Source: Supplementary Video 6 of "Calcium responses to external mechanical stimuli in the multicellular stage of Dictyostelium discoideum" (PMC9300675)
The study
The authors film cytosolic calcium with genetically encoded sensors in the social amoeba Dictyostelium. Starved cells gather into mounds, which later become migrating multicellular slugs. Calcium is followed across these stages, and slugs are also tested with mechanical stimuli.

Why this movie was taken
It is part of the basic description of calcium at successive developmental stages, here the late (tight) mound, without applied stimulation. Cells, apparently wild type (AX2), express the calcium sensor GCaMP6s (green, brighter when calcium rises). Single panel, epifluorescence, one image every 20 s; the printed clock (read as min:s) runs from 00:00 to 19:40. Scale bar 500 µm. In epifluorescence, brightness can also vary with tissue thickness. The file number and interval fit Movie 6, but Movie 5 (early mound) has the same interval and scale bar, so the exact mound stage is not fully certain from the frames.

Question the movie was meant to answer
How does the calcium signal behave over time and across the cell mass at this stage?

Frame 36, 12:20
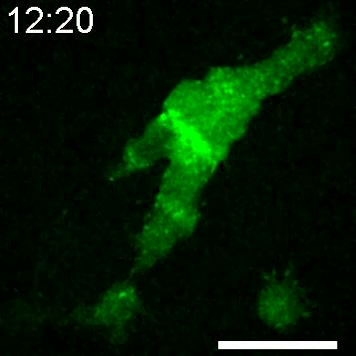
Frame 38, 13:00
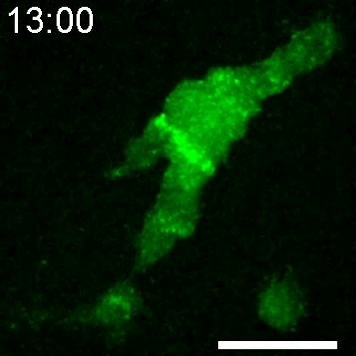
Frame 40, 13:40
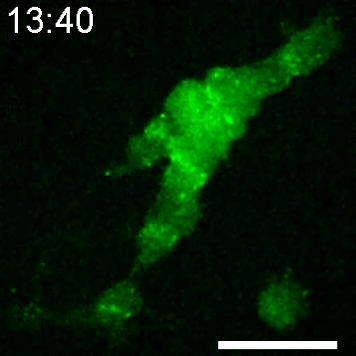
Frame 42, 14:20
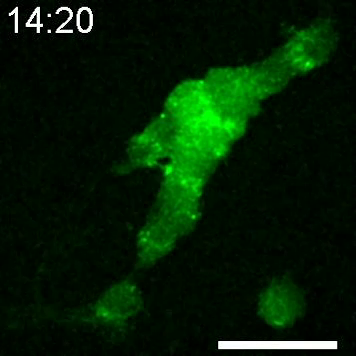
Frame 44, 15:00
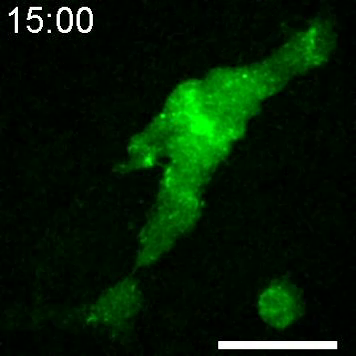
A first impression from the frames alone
Calcium waves appear to cross a thread-thin neck and restart in the clump beyond. Seen: waves fade as the lower stream tapers, then clump cells light up first on the neck side (12:20, about 16:00, 19:40). The first two bands then cross to the far side (13:40; 17:00-18:00), with a delay that suits the relay speed. Known: excitable waves can fail where a thin bridge opens into a larger body, because few sources must excite many cells. Inference: a few cells, or diffusing signal, carry the wave without failure, so a nearly detached clump stays slaved to the central mass. The clump could instead have its own source near the neck, with coincidental timing.

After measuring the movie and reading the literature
Calcium waves seem to cross a thinning bridge
In one slime-mould aggregate, three of three calcium waves reaching the end of an arm were followed 1.2 to 1.4 minutes later by a wave in a clump joined to it only by a thread about 20 µm wide, about the delay expected if ordinary cell-to-cell relay continues, although chance timing is not excluded.

The decisive test, cutting the neck, was not made, and this rests on one clump and three waves. Chance timing gives all three delays in the right window 8-24% of the time in a random-phase model, and a circular-shift test was not significant.

Starving Dictyostelium cells relay cAMP pulses outward from a centre, and calcium rises with them. Here the lower stream of an aggregate pinches until a clump hangs on a thread: neck width falls from about 110 to about 20 µm, and the gap is 80-97 µm.

What is seen is clear. Bands run down the stream at 86-106 µm/min. The stream tip peaks at 11.3, 14.7 and 18.3 min; the clump's near edge follows at 12.3, 16.0 and 19.3 min, 3 of 3. Half-rise delays of 1.29, 1.20 and 1.41 min equal 101-112 µm/min, so no added delay at the neck was measured. Two of three then sweep to the far side, at a slower 66-78 µm/min; the third is cut off by the end of the movie.

Continued ordinary relay explains this best, at about 65%. DIC of the same field shows a ridge across the neck. Carrier and cause are untested: the thread brightens between tip and clump, but once without a clump wave, and cAMP might diffuse across the gap.

Evidence against slaving is real. The earlier event, with a broad neck, was diffuse and not neck-first. A round mound with no bridge fires by itself, and its trace also correlates modestly with the stream. In Movie 8 a widely bridged second mound sends its own waves, some of which collide with the first mound's. In Movie 3 the same clump is mostly quiet from about 7 h 06, with a possible rise at 7 h 20; a strong stream band at 7 h 30 has no follower at 7 h 32 although a thread is visible. DIC shows an apparent break near 7 h 10-14, before a thread is seen again. After the thread is gone, at about 7 h 42-46, the clump brightens at 7 h 52 and 8 h 02, though the stream also brightens at 7 h 52. Sampling is 2 min and waves are fading, so this natural cut decides nothing.

The paper plots the stream waves, with a kymograph that stops above the neck, and does not discuss the clump in the passages read. Outward relay through streams is known (PMC6478855). What remains is one small new case: timing across a thinning bridge.

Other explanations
(1) Own source near the neck with a similar period and matching phase: about 22%. For: the isolated mound fires at 10.0 and 15.3 min without a bridge; Movie 8's lower mound sends its own waves; the clump brightens at 7 h 52 and 8 h 02 after the thread is gone; the first clump event was not neck-first. Against: three delays near the relay speed. The late flashes are weak evidence for autonomy, because stream-tip mean also rises at 7 h 52.
(2) Signal passes only through the agar or dim sparse cells, with the thread irrelevant: about 11%. For: the gap is short, sparse cells are seen beside the neck in DIC. Against: nothing decisive; it cannot be separated from the best explanation with these data.
(3) Artefact of focus, thickness, display or splicing: about 2%. Bands move and are narrow; at most 0.6% of pixels saturate.
(4) A special way of overcoming source-sink failure: not required; no added delay at the neck was measured.

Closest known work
PMC6478855 (opened, selected passages) is nearest: cAMP waves run outward from the centre through aggregation streams and occur in mounds and slugs. Same: relay through connected tissue. Left as new: timing across a narrowing bridge into a nearly detached clump, measured for three waves in one clump. PMC9300675 (source, opened): same aggregate and stream waves; crossing not described. By title and abstract only: PMC6345914 (cAMP waves fade at the slug stage, which fits the later quiet), PMC6408547 (centres arise spontaneously in dense areas, which supports rival 1), PMC10027319 (frequency is set at the signalling centre). Three searches found no thinning-neck case; this is a limited search.

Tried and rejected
Straight-line extrapolation in fixed coordinates made the clump seem to fire progressively early (residuals about +0.1, -0.4, -0.9 min). I set it aside because the stream tip retracts and the clump edge moves; moving ROIs remove the drift, but this choice was made after seeing the data. Plane fits of peak time in the clump were poor (R2 0.12-0.54, windows overlapped the next wave). First sync to Movie 2 printed nothing because of a cut-off; the second works, with Movie 6 spanning 06:40-07:00. The isolated-mound box in a check hit the scale bar; redone in a check. Thread brightening as proof of conduction: rejected because of an unmatched peak.

